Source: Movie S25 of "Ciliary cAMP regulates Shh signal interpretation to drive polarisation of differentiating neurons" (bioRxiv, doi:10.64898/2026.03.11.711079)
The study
The authors film newborn neurons in living slices of chick embryo spinal cord and test how signalling through the primary cilium, including the Shh pathway protein Smo, relates to the actin cytoskeleton and neuron polarisation.

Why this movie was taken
It is the drug-treated half of a pair; the control is a neuron in medium with DMSO carrier. Here the slice is in medium containing 20 µM SAG, a Smo agonist, added at the start of imaging. Embryos were electroporated, with Neurogenin-2 included to promote neuronal differentiation. The left panel is the merge: F-Tractin-GFP (green) labels filamentous actin and mKate2-GPI (magenta) labels cell membranes. The right panel shows F-Tractin-GFP alone. Widefield image stacks were taken, with 5 min intervals stated for actin imaging. The printed clock runs from 0:00 to 8:15, read as hours:minutes. No scale bar is visible in the supplied frames.

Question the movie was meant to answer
How is F-actin distributed over time, and what does the cell's shape do, in a differentiating neuron exposed to SAG?

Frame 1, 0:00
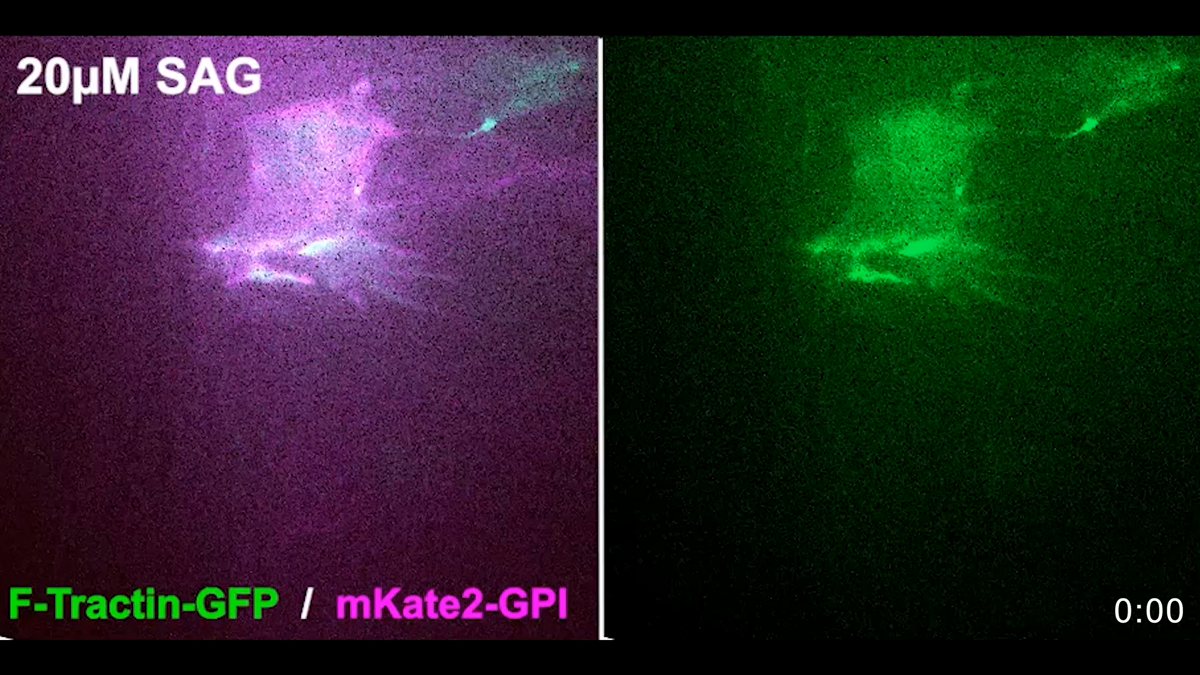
The system is a newborn spinal cord neuron that has to turn a rounded or elongated body into a polarised cell with one axon. From other work, such neurons leave the ventricular surface by actomyosin-driven abscission of their apical end, then rebuild a primary cilium; Shh signalling through Smo can act on Gli transcription or, more directly, on the cytoskeleton. Actin drives filopodia and lamellipodia, contracts the cortex, and concentrates where a process will form. SAG activates Smo directly, so the experiment asks whether excess Smo activity changes where actin assembles and whether the cell keeps a polarised shape.

SAG has only just been added, so this is close to the starting state. The cell already has an uneven actin distribution: F-Tractin is diffuse across the broad, angular body but dense in two elongated patches at one end, where fine spikes, probably filopodia or thin sheets edge-on, fan out. mKate2-GPI outlines the body and shows short projections at its opposite corners, so no single process yet dominates. The patches could belong to an overlapping neighbour, as widefield stacks blur depth. A second cell nearby carries a compact actin focus at the tip of a tapering process, possibly a growing or retracting end.

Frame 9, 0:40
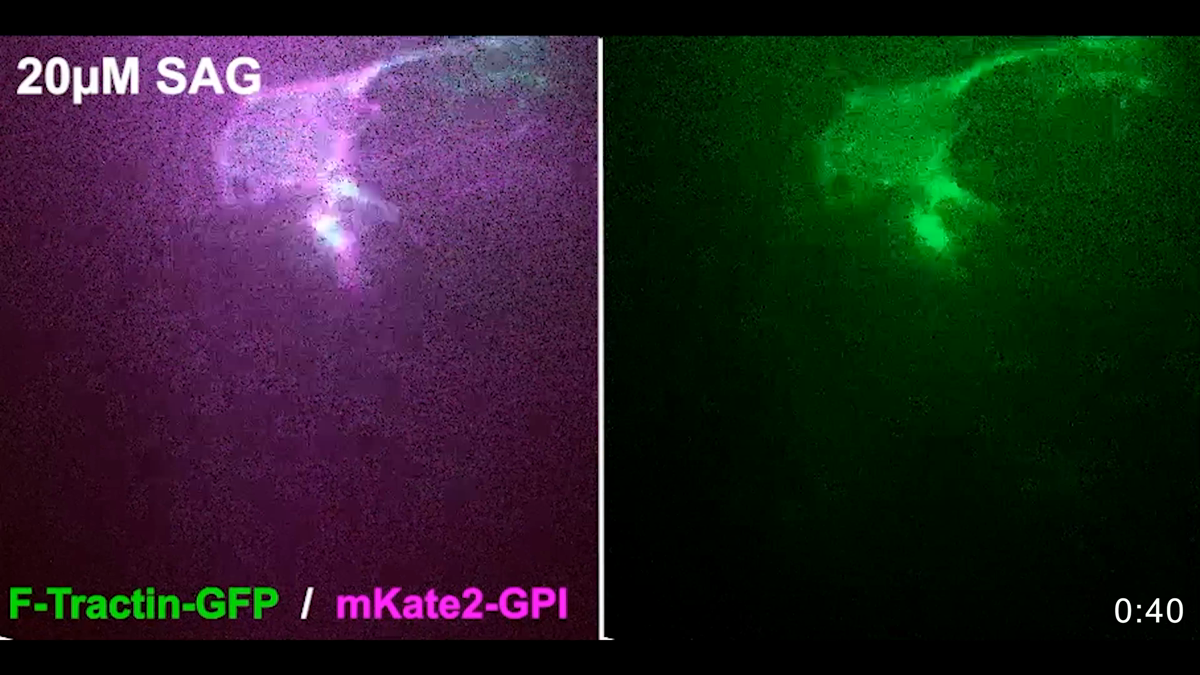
The neuron advances a growth-cone-like protrusion from its actin-rich end, then pulls it back. By 0:15 to 0:25 much of the F-Tractin had moved outward from the body edge to the tip of a narrow, membrane-lined stalk, where the broad spiky end condensed into one focus, while a smaller focus stayed partway along the stalk. Between 0:30 and 0:40 the tip draws in toward this inner focus, leaving a short, actin-dense stub near the body. Local actin polymerisation probably drove the advance. Myosin contraction or lost adhesion could explain the withdrawal, but neither is labelled.

As the first process shortens, two other sites start up. By 0:30 to 0:35 a short, actin-rich side branch appears on the body beside the stub. Over the same time a corner at the opposite side draws out, and by 0:40 it is a long, actin-lined process arching toward the neighbour. Its rapid appearance suggests fast extension, though part may have come into focus. Actin is thus assembling at three sites, with no settled axis. This exploration cannot yet be credited to SAG. The continuous stalk makes it likelier that the initial patches belonged to this neuron.

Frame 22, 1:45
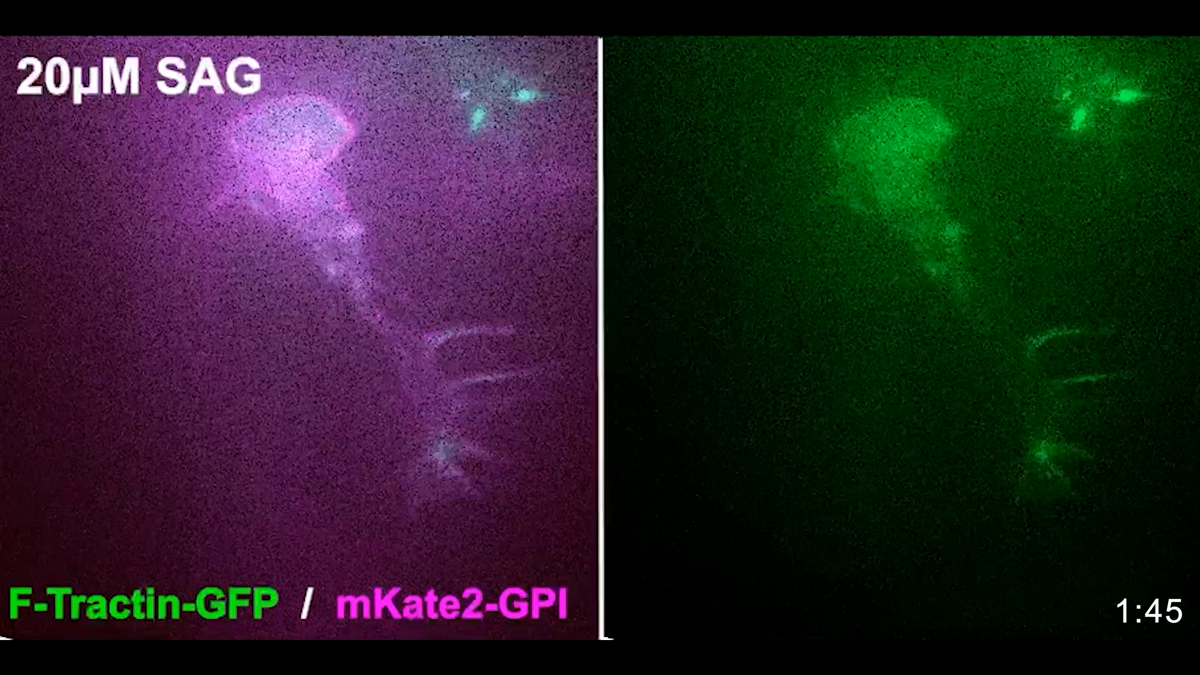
The neuron has broken symmetry: one process now outgrows the others and looks like an early axon, though no axonal marker confirms it. It arises from the side branch beside the actin-dense stub and advances fairly steadily from 0:50 to about two body lengths. F-Tractin moves outward with the tip, fitting local actin assembly in a growth cone. The shaft carries weaker signal with a few small foci at 1:30 to 1:35, and the body a diffuse one.

The competitors are lost. The arching process is reduced to a spike by about 1:00, by retraction or leaving focus, and the stub shrinks to a focus that is absorbed into the body by 1:35. The body loses its corners and tapers into the shaft.

Long filopodia project from one side. The uppermost stays nearly in place while the tip passes it, so it was probably left behind by the growth cone and held by adhesion. So far SAG has not prevented polarised outgrowth; whether it altered its pace needs the control.

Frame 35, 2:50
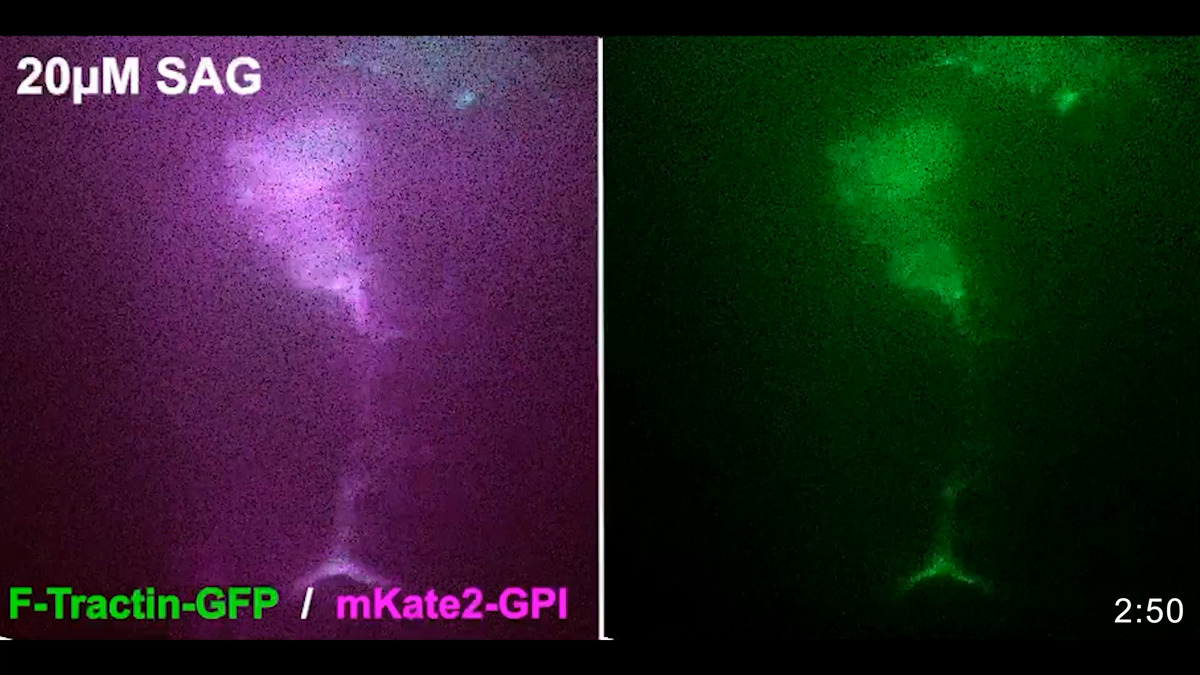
The neuron keeps its single leading process, and the growth cone at its tip turns as it lengthens. The tip advances until about 2:20 while veering to one side, holds its place until 2:35, then steps forward once more by 2:45. By 2:50 F-Tractin is concentrated in an anchor-shaped cone with two side arms, probably a spreading front probing for a direction. The shaft is now thin and straighter, as if pulled taut between cone and body, though tension is not measured.

The filopodia left along the shaft are mostly gone by 2:05, the uppermost already by 1:55, so any adhesion there was brief. As they fade, a second actin-rich site builds from 1:50 to 2:00 where body meets shaft. It sprouts spikes and by 2:35 has shifted outward as the body's base lengthens, resembling the actin waves known from hippocampal neurons (PMC4805541), although cytoplasm flowing into the shaft could look similar. By 2:50 this base has shortened into a bulge with a narrow, actin-rich neck, and a thin spike is just visible on the shaft beyond it. Under SAG, polarity persists despite this extra proximal activity.

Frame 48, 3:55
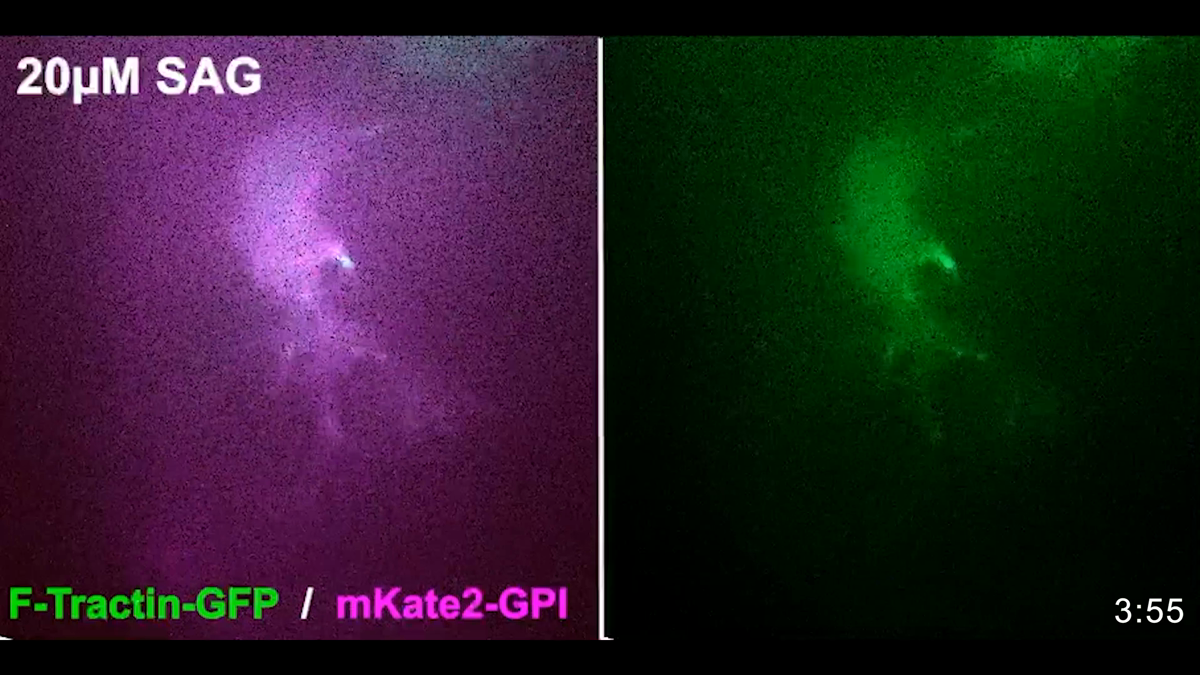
The neuron loses the polarity it had built: its leading process stalls and then retracts, while actin assembly shifts back toward the body. The growth cone makes no headway after 2:50. Its side arms shrink, F-Tractin condenses, and by 3:35 only a small focus remains. From 3:40 that focus is gone and the tip, still joined to a visible shaft, steps back until only a short, faint stub remains at 3:55. The process thus loses about half its length in 20 min, faster than it grew. Lost adhesion followed by contraction could explain this.

Rival actin sites arise before this collapse. At 2:55 a focus forms on the shaft where a spike stood, while the neck keeps its own actin, so it probably assembled locally; by 3:20 it has drawn out into a long side branch. From 3:30 the branch splits and blurs, persisting as a faint patch off to one side. Another focus lights up on the body's flank by 3:30, about 10 min before the tip withdraws, and becomes a hooked protrusion by 3:55, as spikes fan from the base. A weak focus also stays where the old shaft met the body.

This order fits competition for actin, though it does not prove it. The polarity at 2:50 was not stable; one neuron cannot show that excess Smo activity was the cause.

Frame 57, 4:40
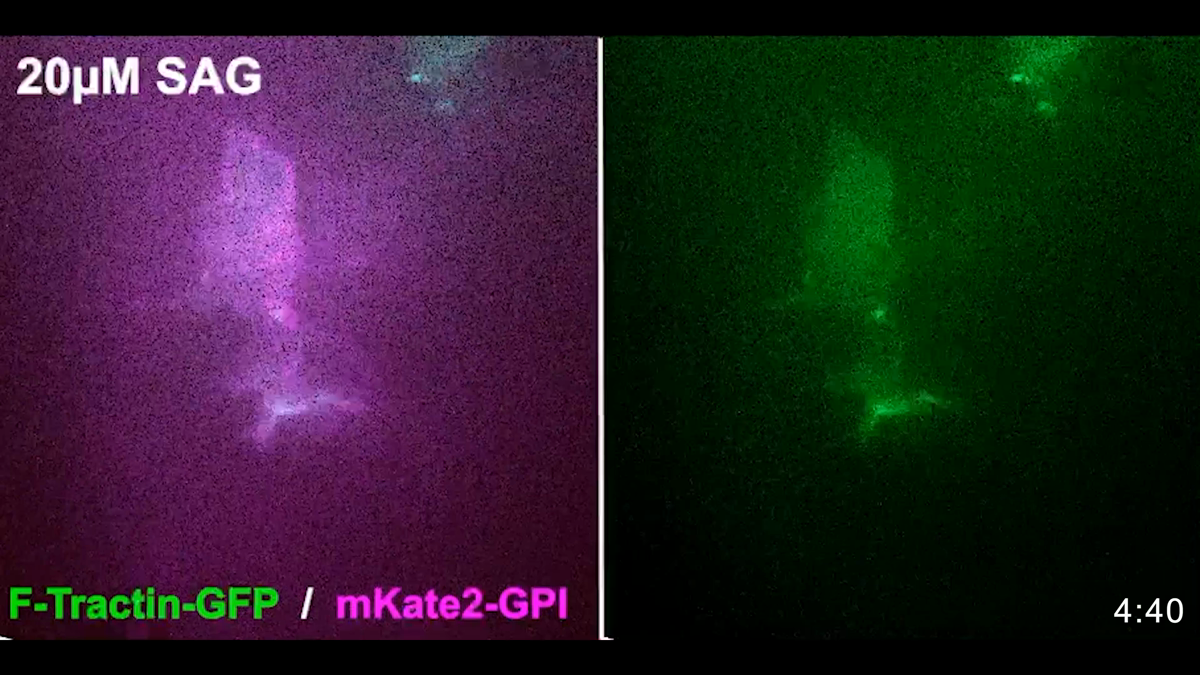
The neuron rebuilds a leading process from the base of its body, at about the site where the first one was lost. The flank protrusion does not become a process: it shortens to an actin focus by 4:10, then to a dim, membrane-rich bump, and is gone by 4:25. Meanwhile the spikes at the base give way to a broad fan by 4:20, which narrows into a two-armed, F-Tractin-rich front on a short stalk. This front resembles the earlier growth cone, but it advances only slowly up to 4:40. Competition for actin regulators or membrane could explain why one site fades as the other builds, though this is a guess.

The body straightens and elongates in line with the new process. A small actin focus persists where it meets the stalk. It coexists with the flank focus at 4:15 to 4:20, so it is a separate structure, possibly a contractile neck.

A faint patch beside the base moves slightly outward and fades after 4:10. It continues from the earlier side branch and lies away from the old shaft, so it is probably the end of that branch leaving focus or withdrawing. A thin spike also starts on the other side of the base by 4:40. Under SAG, the neuron can thus still repolarise.

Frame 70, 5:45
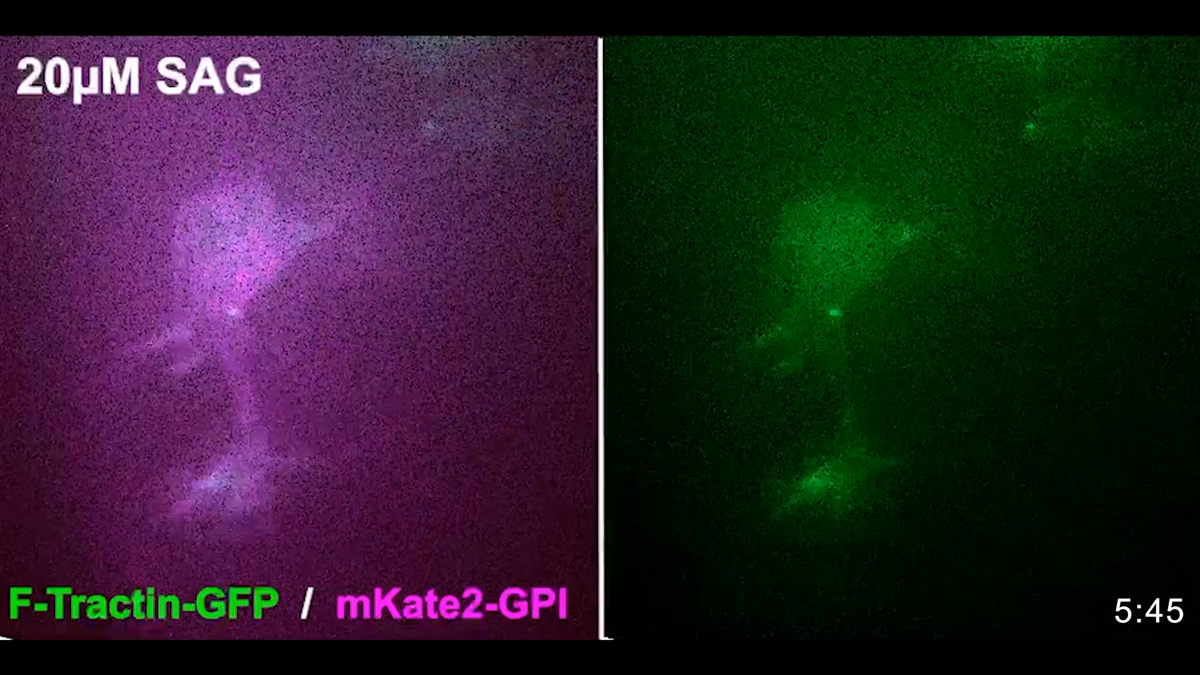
The neuron extends its rebuilt leading process, and the growth cone advances by cycles of spreading and condensing. At 4:50 to 5:00 the two-armed front draws into a compact, F-Tractin-rich knob with little advance. From 5:10 it fans out, and by 5:25 to 5:35 it forms a broad arc with its longer arm on the opposite side from before. By 5:45 the process has nearly doubled in length and the cone is condensing again. Such cycles probably reflect alternating actin protrusion and contraction while the cone samples directions. Part of the old knob stays in place behind the new front until 5:30 and is gone by 5:35, so this actin was probably left behind and disassembled.

The body shortens and rounds as the process grows. The small actin focus persists at their junction, which favours a stable neck structure.

Competition never fully stops. The spike at the base carries an actin focus at 5:00 to 5:05, dims, brightens again at 5:35 and is forked by 5:45, while the opposite flank draws out a pointed protrusion from about 5:35. Under SAG, the neuron thus keeps a dominant process while still starting others.

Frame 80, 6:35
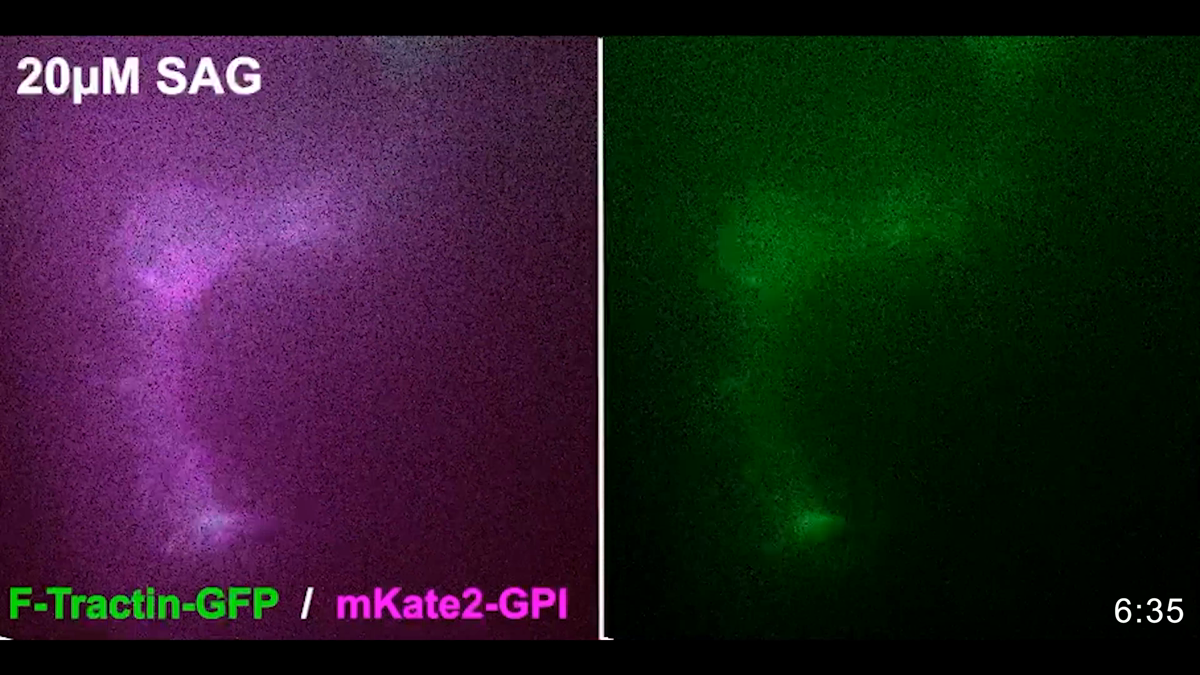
The neuron strengthens its leading process while growing a second one from its opposite flank, so it now looks bipolar. The flank point seen at 5:45 lengthens and widens from about 6:05, and by 6:20 it carries patchy F-Tractin, although overlap with the neighbour's faint process could add to this signal. The body shifts away from that side while the growth cone stays put, bending the cell.

The forked spike at the base does not become a process. Its upper tine stays in place and fades by about 6:10. A patch of actin from the lower tine moves outward along the shaft, reaches a focus just behind the growth cone at 6:20 and blends with the cone region by about 6:30. This again resembles an actin wave, and the shaft is thicker after it passes, as in hippocampal neurons where waves widen the neurite (PMC4805541).

The growth cone condenses and advances until 5:55, then nearly pauses, reaching sideways by 6:35. The neck focus brightens at 6:00, then dims and shifts to the body's edge as the neck widens, as if a constriction were relaxing. SAG's role still needs the control.

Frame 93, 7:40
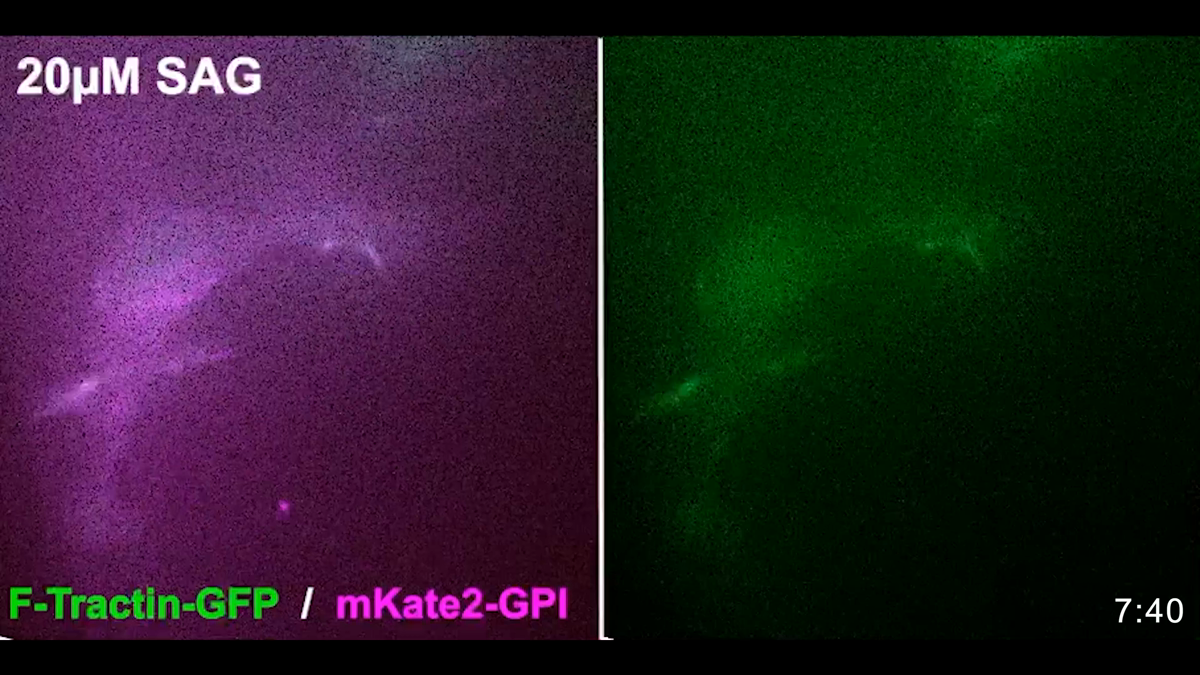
The neuron loses its leading process for the second time and shifts actin assembly to its rivals. Until 6:55 the growth cone holds its place and reshapes around a side arm while the shaft thins. By 7:10 F-Tractin is split between the tip and a focus just behind it. The tip then draws back, and by 7:20 it has gone and the focus behind is a dense knot of actin and membrane with a short tail, which fits retraction. The knot's actin is gone by 7:25. A blurred, faintly F-Tractin-positive end nonetheless lies near the old distance at 7:40, so part of the process has probably left focus instead. A few membrane specks near the old tip from 7:20 could be shed fragments or loose debris.

A separate mid-shaft focus, weak before 7:00 and clear from 7:10, seeds spikes on both sides of the shaft, and by 7:40 one is a strong, actin-rich branch. Meanwhile the opposite process splays at 7:10 and gains a sharp, curved actin front by 7:40.

The mid-shaft focus precedes the collapse, so it may have drawn actin from the growth cone, though actin freed by the collapse could also feed it; both are guesses. Repeated collapse suggests unstable polarity under SAG, but needs the control.

